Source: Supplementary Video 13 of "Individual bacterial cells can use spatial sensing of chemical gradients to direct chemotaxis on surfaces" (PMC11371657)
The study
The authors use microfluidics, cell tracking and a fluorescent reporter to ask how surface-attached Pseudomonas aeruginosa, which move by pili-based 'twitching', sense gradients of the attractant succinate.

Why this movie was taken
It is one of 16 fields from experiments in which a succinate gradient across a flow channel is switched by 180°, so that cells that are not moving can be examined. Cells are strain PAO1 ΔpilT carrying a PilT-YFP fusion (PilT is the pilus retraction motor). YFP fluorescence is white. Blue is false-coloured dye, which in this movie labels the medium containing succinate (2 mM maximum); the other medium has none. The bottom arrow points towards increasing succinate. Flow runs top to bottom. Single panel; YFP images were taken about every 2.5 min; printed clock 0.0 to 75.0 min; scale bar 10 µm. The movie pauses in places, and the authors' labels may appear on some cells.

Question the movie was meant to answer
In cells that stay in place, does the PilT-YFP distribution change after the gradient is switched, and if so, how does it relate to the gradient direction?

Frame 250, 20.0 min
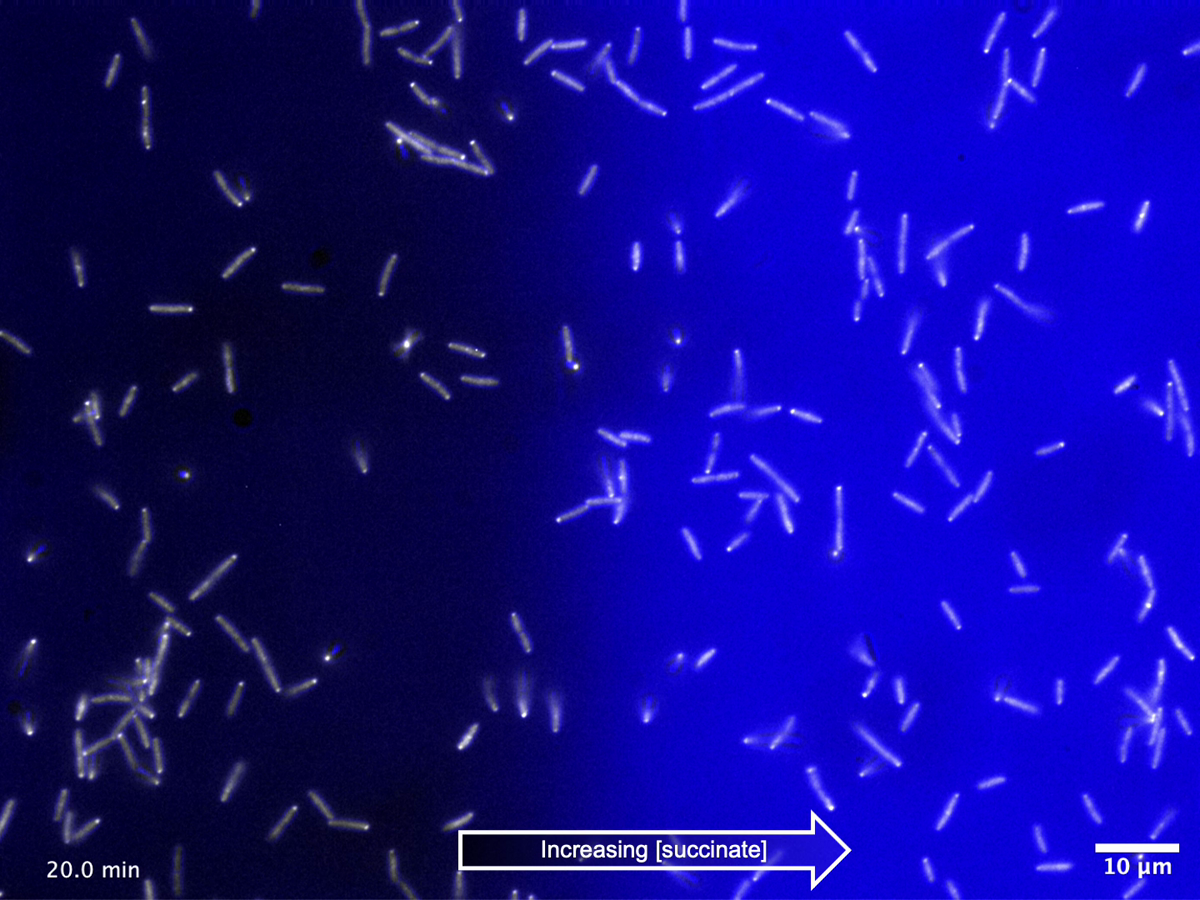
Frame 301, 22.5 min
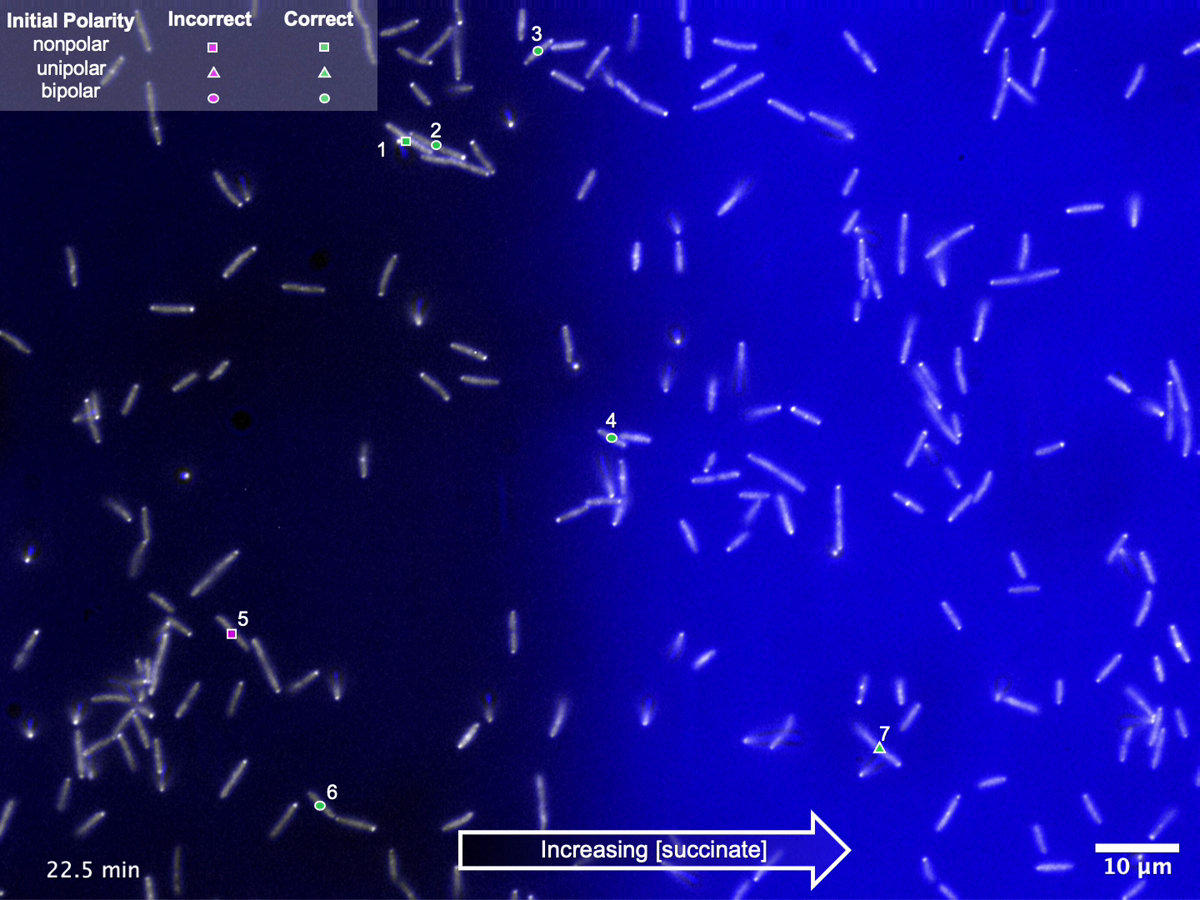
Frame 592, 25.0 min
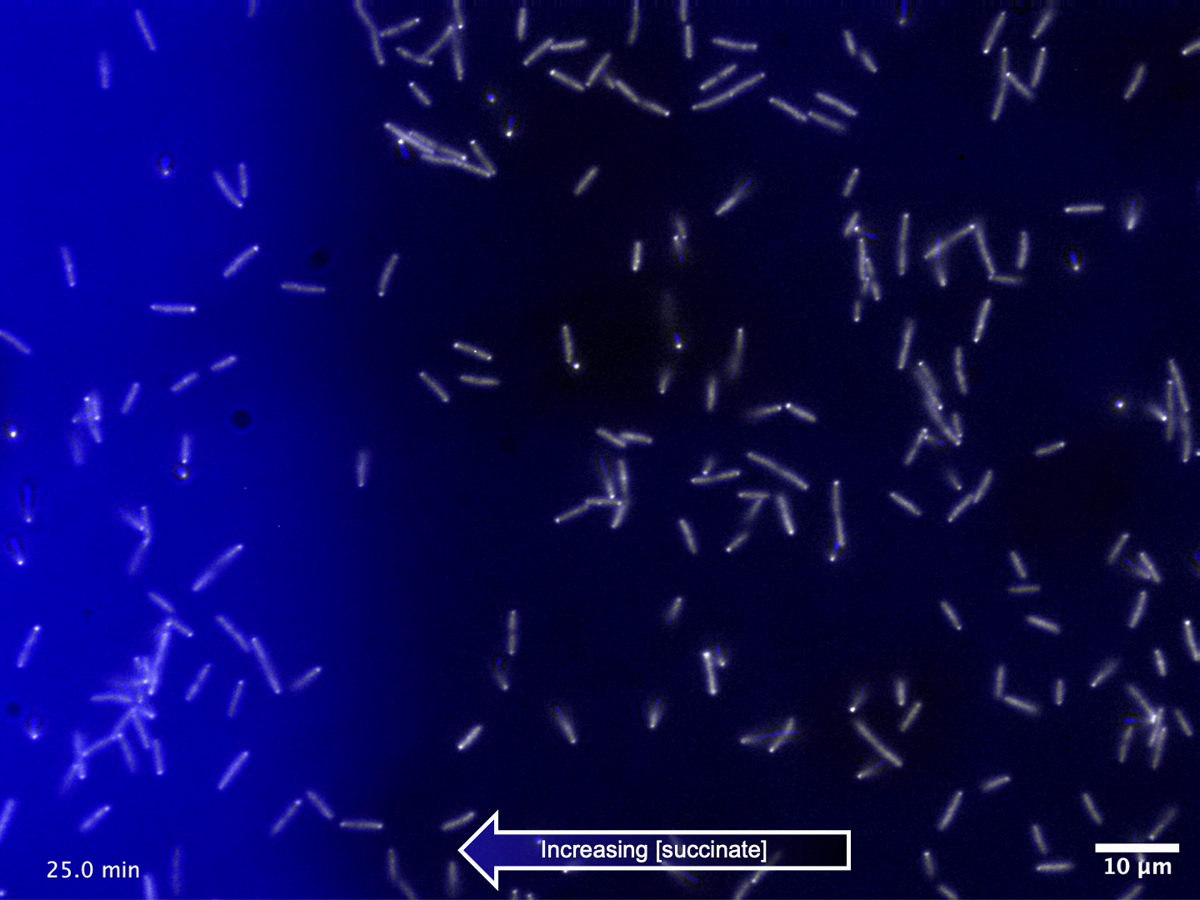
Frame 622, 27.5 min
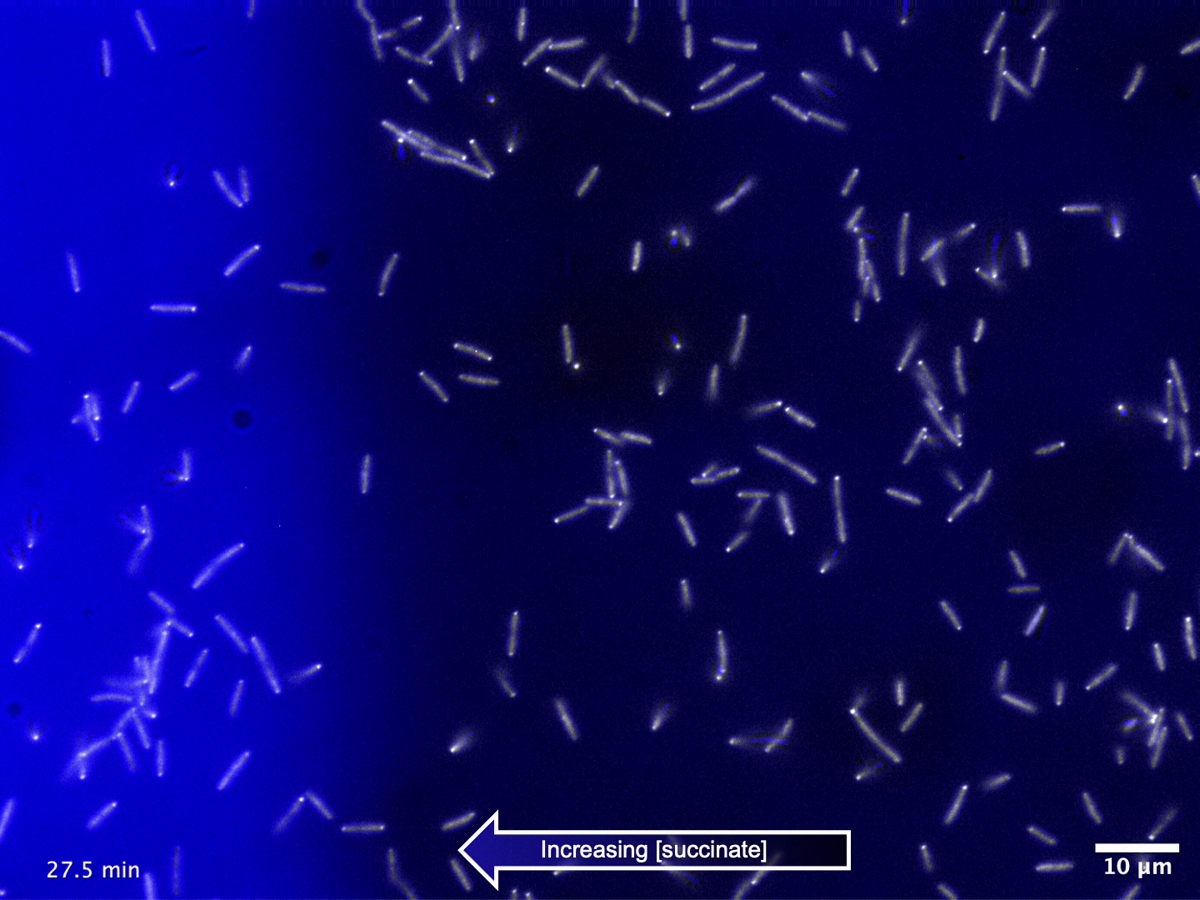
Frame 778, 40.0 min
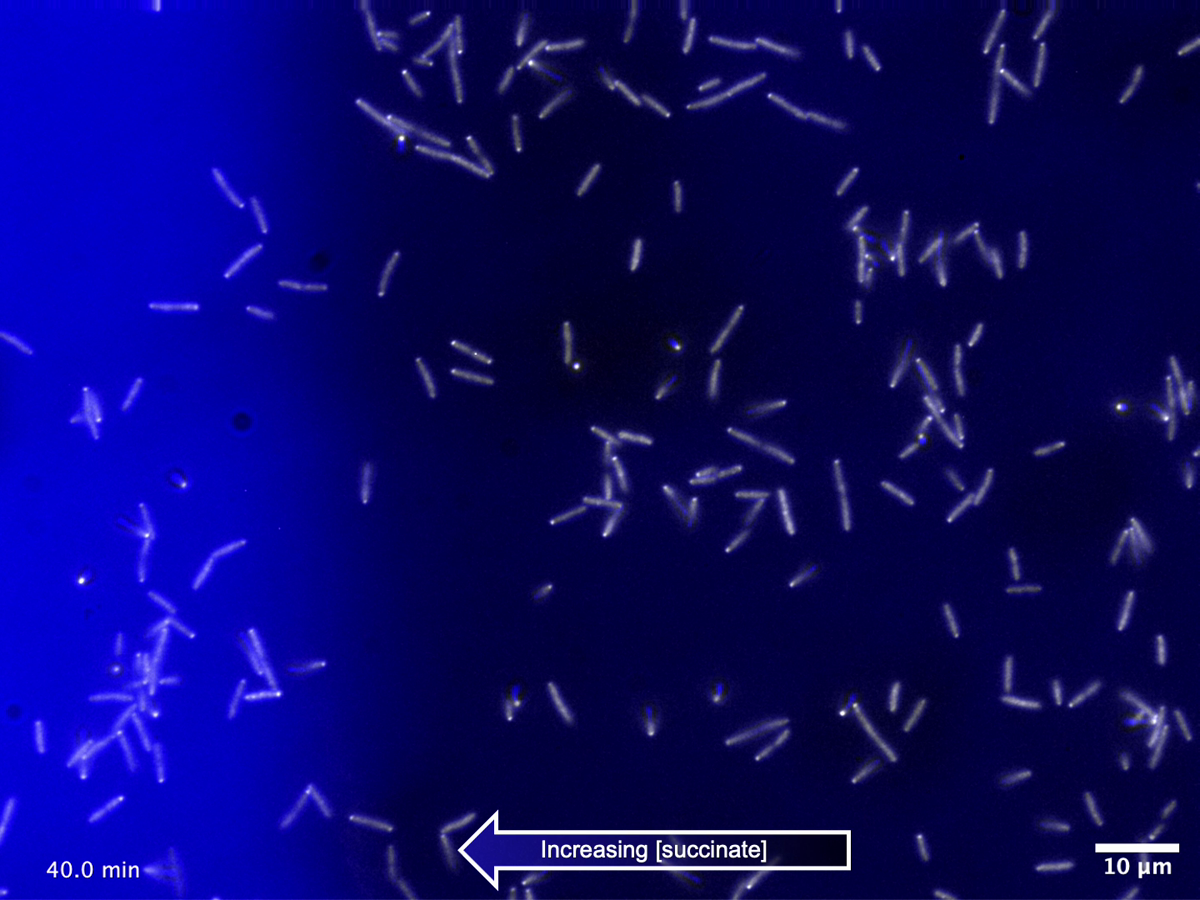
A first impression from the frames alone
Apparent correct repolarization occurs where the visible gradient is almost flat, and the one wrong-way cell is on the side that gained succinate. Seen: after the switch the dye transition moves toward the former low side. By the scale bar, cell 4 is then roughly 30 µm and cell 7 roughly 60 µm from it, in nearly uniform dark medium. Cell 4 shifts by 27.5 min, and cell 7 shows its new up-gradient focus from 30 min. Cell 5, bathed in the new succinate, brightens at its down-gradient pole. Inference: the outcome may depend on local concentration or its history as well as gradient direction. Cells in low succinate could read very shallow relative gradients, as expected if sensing is logarithmic. Falling succinate could destabilize an old polarity, or a rise could suppress directional choice. A step in time cannot choose a pole by itself, so it would act as a permissive factor. Seven author-chosen cells cannot separate this from chance, and cell 7's end was blurred by tilt earlier.

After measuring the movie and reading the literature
Bacteria repolarize correctly outside the visible gradient
After a food gradient is flipped, those stationary bacteria that the authors marked as changing their pilus-motor pole mostly chose the side towards food even where the dye looks flat (21 of 23 events on the food-poor side, six movies), and most wrong choices were on the food-rich side; the paper already reports the dependence on concentration, but not on distance from the gradient.

What is missing comes first: no blind test of pole choice succeeded, and no data here can show what the cells sensed. My automated measurements failed their positive control, and the second run as a whole even leaned the wrong way. What follows rests on the authors' manual labels for 50 of their 171 events, in 6 of 16 fields.

When the succinate gradient is reversed, some stationary cells move PilT-YFP to one pole. The first reader noticed that several correct cells lie where the dye looks flat, and that the one incorrect cell is on the side that gained succinate.

The geometry holds. Dye fits put cells 3, 4 and 7 at 29, 37 and 66 µm into the poor side of a transition with w about 14 µm. But cell 5, the wrong-way cell, is in a steep part, 12 µm from the midpoint, and cell 6, which also gained succinate, was correct. The foci are uneven: cell 3 is clear, cell 4 is clear by eye but weak by number, cell 7 is confounded by tilt and a bright neighbour, and cell 5 has one convincing frame before it disappears.

Pooling labels, 37/39 events were correct on the poor side and 6/11 on the rich side (p=0.004). The paper already reports this pattern on the full set: 100/110 after a decrease and 39/51 after an increase, with Weber's law and receptor saturation offered. My events are a subset, split by final side and not by temporal change.

The flat-region part is not plotted in the figures I opened. Where the modelled gradient is below 0.0006 mM/µm, the minimum imposed on tracked cells, 21/23 poor-side events were correct, 16 of the 23 from two movies; steeper, 16/16. Against a general claim, flat rich-side events were 2/5, and beyond 5 w only 2/3 were correct. Events also seem rarer in flat medium (23/235 against 16/84, p=0.03, rough denominators).

This does not show sensing without a gradient. A residual gradient below the dye display is not excluded, and I did not test the dye tail. The interface is still moving after the switch in Videos 8 and 3, and Fig. 5c shows a concentration transient, so a passing steep gradient is my preferred cue at about 0.45. Its passage over the labelled cells is inferred, not seen. Unblinded scoring and very sensitive logarithmic sensing remain possible.

Verdict: the pattern is partly confirmed. Its concentration and history part is already in the source paper (PMC11371657, the nearest known). What is left is a modest, untested lead about labelled cells on the poor side.

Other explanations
1. Very sensitive logarithmic sensing of the steady tail: 0.2. For: the relative gradient grows in an error-function tail; cell 4 would see about 0.5 µM; correctness within 2.2-3 w is 8/8. Against: beyond 5 w pure diffusion leaves essentially no succinate, so it would need a residual background gradient; I did not test for a non-Gaussian dye tail, and the display floor hides one. The blue low plateau in the main movie is flat or rises slightly away from the transition (59 to 66), possibly illumination. Events beyond 5 w are only 2/3 correct, so sensing that far out is not shown at all.
2. Unblinded labelling or selection: 0.2. Two authors scored by hand with strict rules, not stated to be blind. My automated runs on stationary cells gave no bias in flat poor medium (0.035±0.021, n=25; -0.025±0.037, n=26) but recovered at most 2 labelled cells and missed their shifts, so they neither support nor refute.
3. Another cue of the same sign (flow disturbance, another solute, neighbours): 0.15. The dye itself is unlikely: flat poor-side events are correct where dye labels succinate (16/18) and where it labels succinate-free medium (5/5).
4. Cell 5 as evidence about history: weak; one cell, one clear frame, steep region, and cells 1 and 6 contradict it in the same movie.

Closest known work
PMC11371657 (source, opened): nearest. Same events and the same history and concentration effects; what is left is only the relation of correctness to distance from the gradient.
PMC12632253 (2025 Pil-Chp review, passages opened): describes the source result and stresses steep gradients; passages read do not discuss flat-region responses.
PMC9734745 (twitching towards antibiotics, passages opened): moving cells strongly biased near the centreline where gradients are steepest; does not address stationary cells far out in the passages read.
PMC5085096 (abstract only): eukaryotic directional sensing follows relative steepness; same idea, other organism. PMC2851563 (abstract only): E. coli senses the gradient of ln concentration; swimming and temporal.

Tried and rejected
Automated pole-balance tests with a pre-switch null: 47 and 49 usable cells; flat poor medium 0.035±0.021 and -0.025±0.037. Whole-set values were -0.003±0.022 and -0.10±0.04, the second run negative (p=0.037), that is against the expected direction, mainly from the rich side (-0.17±0.08, p=0.031), with a similar and noisy pre-switch null (-0.14±0.10). The positive control failed (2 labelled cells recovered in the second run, +0.08 and -0.05), so neither run is used for or against. Hand-placed pole boxes for cells 4 and 7 are contaminated by neighbours. Drift is small (0.4-1 px; 3.2 px in one movie). The 22.5-min freeze is the authors' pause. Rate denominators include imperfect segmentation and non-stationary cells. An error in my first draft, naming Videos 1 and 8 for the moving interface, is corrected to Videos 8 and 3.

